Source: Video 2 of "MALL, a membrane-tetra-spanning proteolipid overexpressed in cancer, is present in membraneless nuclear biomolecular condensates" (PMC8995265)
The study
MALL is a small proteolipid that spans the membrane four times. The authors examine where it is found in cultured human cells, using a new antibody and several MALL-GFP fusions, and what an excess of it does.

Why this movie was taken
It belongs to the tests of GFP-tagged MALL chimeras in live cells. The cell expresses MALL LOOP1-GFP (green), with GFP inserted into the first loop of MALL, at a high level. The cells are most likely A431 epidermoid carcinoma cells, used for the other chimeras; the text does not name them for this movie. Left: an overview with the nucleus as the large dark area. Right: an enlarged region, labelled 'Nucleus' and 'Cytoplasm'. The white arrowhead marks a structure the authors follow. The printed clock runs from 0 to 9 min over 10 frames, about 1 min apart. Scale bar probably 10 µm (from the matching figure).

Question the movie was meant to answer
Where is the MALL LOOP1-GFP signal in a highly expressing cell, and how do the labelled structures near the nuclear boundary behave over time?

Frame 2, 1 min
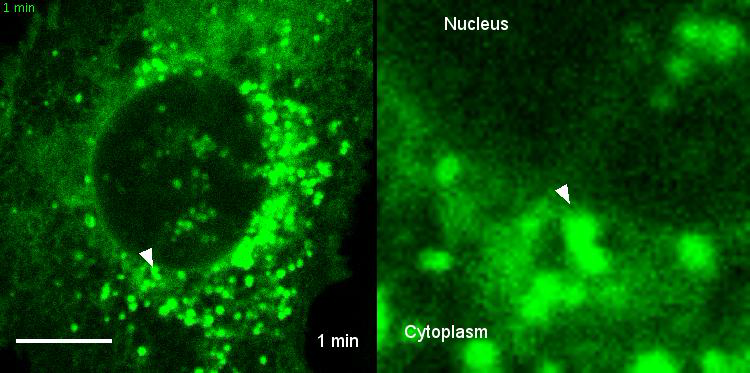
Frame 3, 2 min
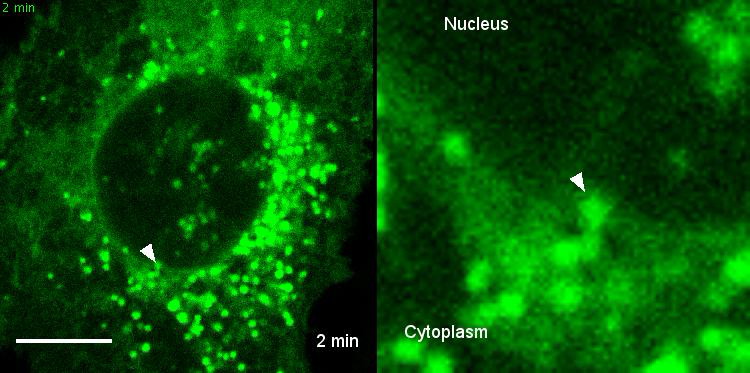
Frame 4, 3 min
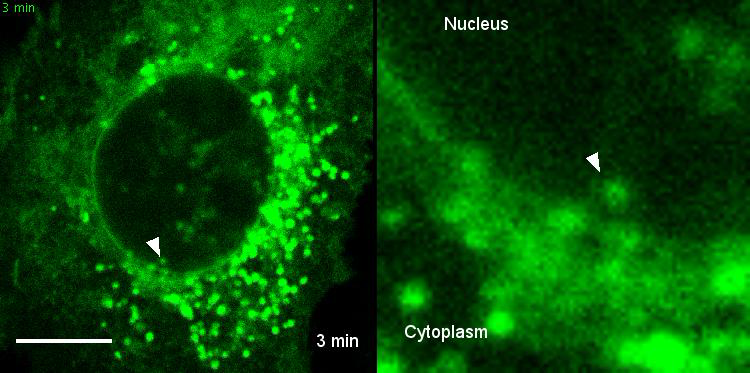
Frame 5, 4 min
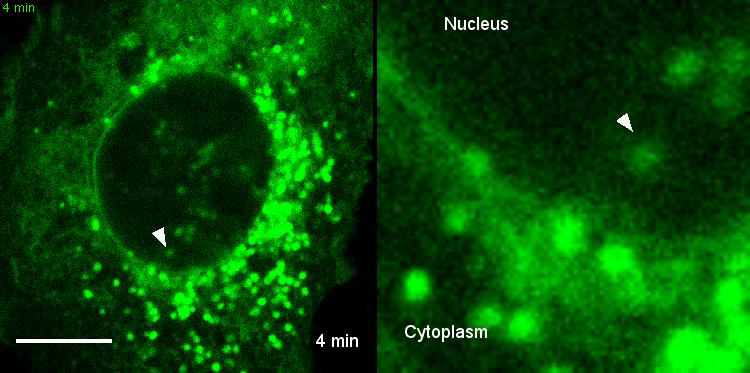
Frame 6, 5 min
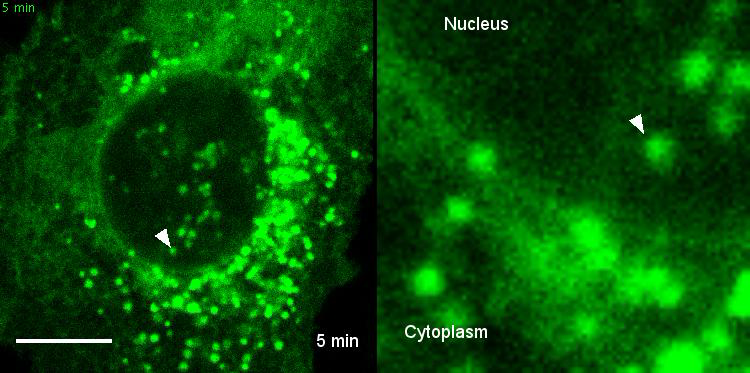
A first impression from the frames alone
A MALL-rich body seems to leave the nuclear boundary, move about 2 µm inward and stay. Seen: the arrowed body is two-lobed at the boundary (1 min), a head on a thin neck (2 min), separate (3 min), and well inside the nuclear outline from 4 min. It stays there to 9 min. Neither the nuclear rim nor other puncta make a comparable step. Known: a micrometre-scale object is far too large for a nuclear pore, so interphase passage would need envelope budding, an invagination, local rupture, or assembly from material delivered at the inner nuclear membrane. Inference: a tetraspanning proteolipid may reach the nuclear interior as a lipid-protein droplet released from the envelope. The focal shift between 2 and 3 min leaves the crossing unproven.

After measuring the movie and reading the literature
Does a MALL blob really enter the nucleus?
In the one cell filmed, one glowing MALL blob seems to move about 2.5 µm from the edge of the nucleus to a place over its dark interior, as the authors themselves reported, but the single-plane movie cannot show whether it went in, slid along a fold of the nuclear surface, or was confused with a neighbouring blob.

First, what cannot be done: the movie is one plane, one colour, one frame a minute, and follows one body in one cell. Entry into the nucleus cannot be tested here, and none of the three other movies shows this construct.

The arrowed structure behaves broadly as described. It touches the nuclear edge at 0-2 min, looks two-lobed and then head-and-neck shaped, and by 4 min lies over the dark nuclear area. Relative to one reference nuclear dot it moves about 2.5 µm from 1 to 4 min, in growing steps. It then creeps further in; an unstable outline fit puts it about 0.5 µm inside at 4 min and over 1 µm inside by 7-9 min. The scale assumes a 10 µm bar.

Three things stop this being proof of entry. Focus is unstable: nuclear dots dim and brighten together while cytoplasmic puncta do not, and one flip falls between 2 and 3 min. The body later follows the other dots in brightness (r=0.87, six frames). Identity is weak: puncta link between frames little better than offset points, only 14-33% of nuclear dots link closely, and a dim inner spot lay within about 0.8 µm of the later position at 2 min. The smooth intermediates argue against a swap without excluding it. Finally, a faint line lies near the path before the move. With equal searches it exceeds adjacent nucleoplasm in 10 of 10 frames.

That line might be an envelope fold, since the construct labels the envelope. Evidence against is real: ridges as strong occur elsewhere around the rim and in at least one distant window in 6 of 10 frames, and from 6 min the body sits about 1.2 µm away from the line. Nuclear area gives no reliable depth.

The source paper reports the event. Fig. 2D prints this cell and arrow, its legend says the structures 'appear to traverse the nuclear envelope and enter the nucleus', and the text calls it sporadic. Invaginations are addressed only for endogenous MALL in fixed cells. Precedents exist for both readings: late endosomes in envelope invaginations (PMC5362417) and lumenal droplets released through a breaking inner membrane (PMC6349838).

I judge the displacement plausible, the crossing unproven and the finding already in the paper: about 50% a body on the cytoplasmic side, 30% identity or focus error, 14% true entry, 6% inner-membrane infolding. A fast z-stack with an inner-membrane marker would decide.

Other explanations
(1) Identity swap or focal reveal, ~30%: the inner body was already present out of plane and a different rim punctum was arrowed earlier. FOR: 1-min sampling, weak linkability, focus flip at 2->3 min, dim inner spot at 2 min ~0.8 µm from the later position. AGAINST: orderly intermediate at 3 min; steps rise 0.3, 0.5, 0.9, 1.3 µm; 3 and 4 min share the same dim focal state.
(2) True passage into the nucleoplasm as a lipid-protein body (budding, rupture or release from the inner membrane), ~14%. FOR: apparent position, head-and-neck shape, the body leaving the streak by 6 min, and live precedent for lipid droplets released by inner-membrane breakdown (PMC6349838). AGAINST: no marker, no visible rim break; precedent is lumenal lipid droplets in hepatocyte-type cells.
(3) Inner-membrane-only infolding carrying the body, ~6%. FOR: neck and line. AGAINST: untested.

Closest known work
PMC8995265 (source, opened): nearest; same event, cell and reading. Left as new: only the caution about focus, identity and a possible fold, none of it a biological result.
PMC5362417 (opened, passages): Rab7 late endosomes penetrate SUN2-lined envelope invaginations, seen live too; same geometry as the preferred guess, different cargo, with an envelope marker.
PMC10415338 (opened, passages): HIV-1-loaded Rab7 endosomes promote such invaginations; infected cells.
PMC6349838 (opened, passages): live release of lumenal lipid droplets into nucleoplasm as the inner-membrane ring disintegrates; closest precedent for true entry; not a proteolipid.
PMC10133345 (opened, passages): EM separates free nuclear droplets from cytoplasmic droplets in invaginations, the distinction this movie cannot make.
PMC4579783 (abstract only): envelope-docked endosomes.

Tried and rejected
Nuclear area as a depth gauge: a fixed threshold suggested a smaller nucleus in bright-dot frames, but a background-relative threshold removed it (r=-0.34). First streak test searched more lines for the streak than for controls, which was unfair; the equal 400-line search replaces it. Streak uniqueness failed. Streak as a track failed after 5 min (body ~1.2 µm off). Linking of other puncta is too weak to support the first reader's 'no other puncta make a comparable step'. Frame means (70-78) and saturated fraction (~1%) show no steady bleaching, and frames differ from one another.

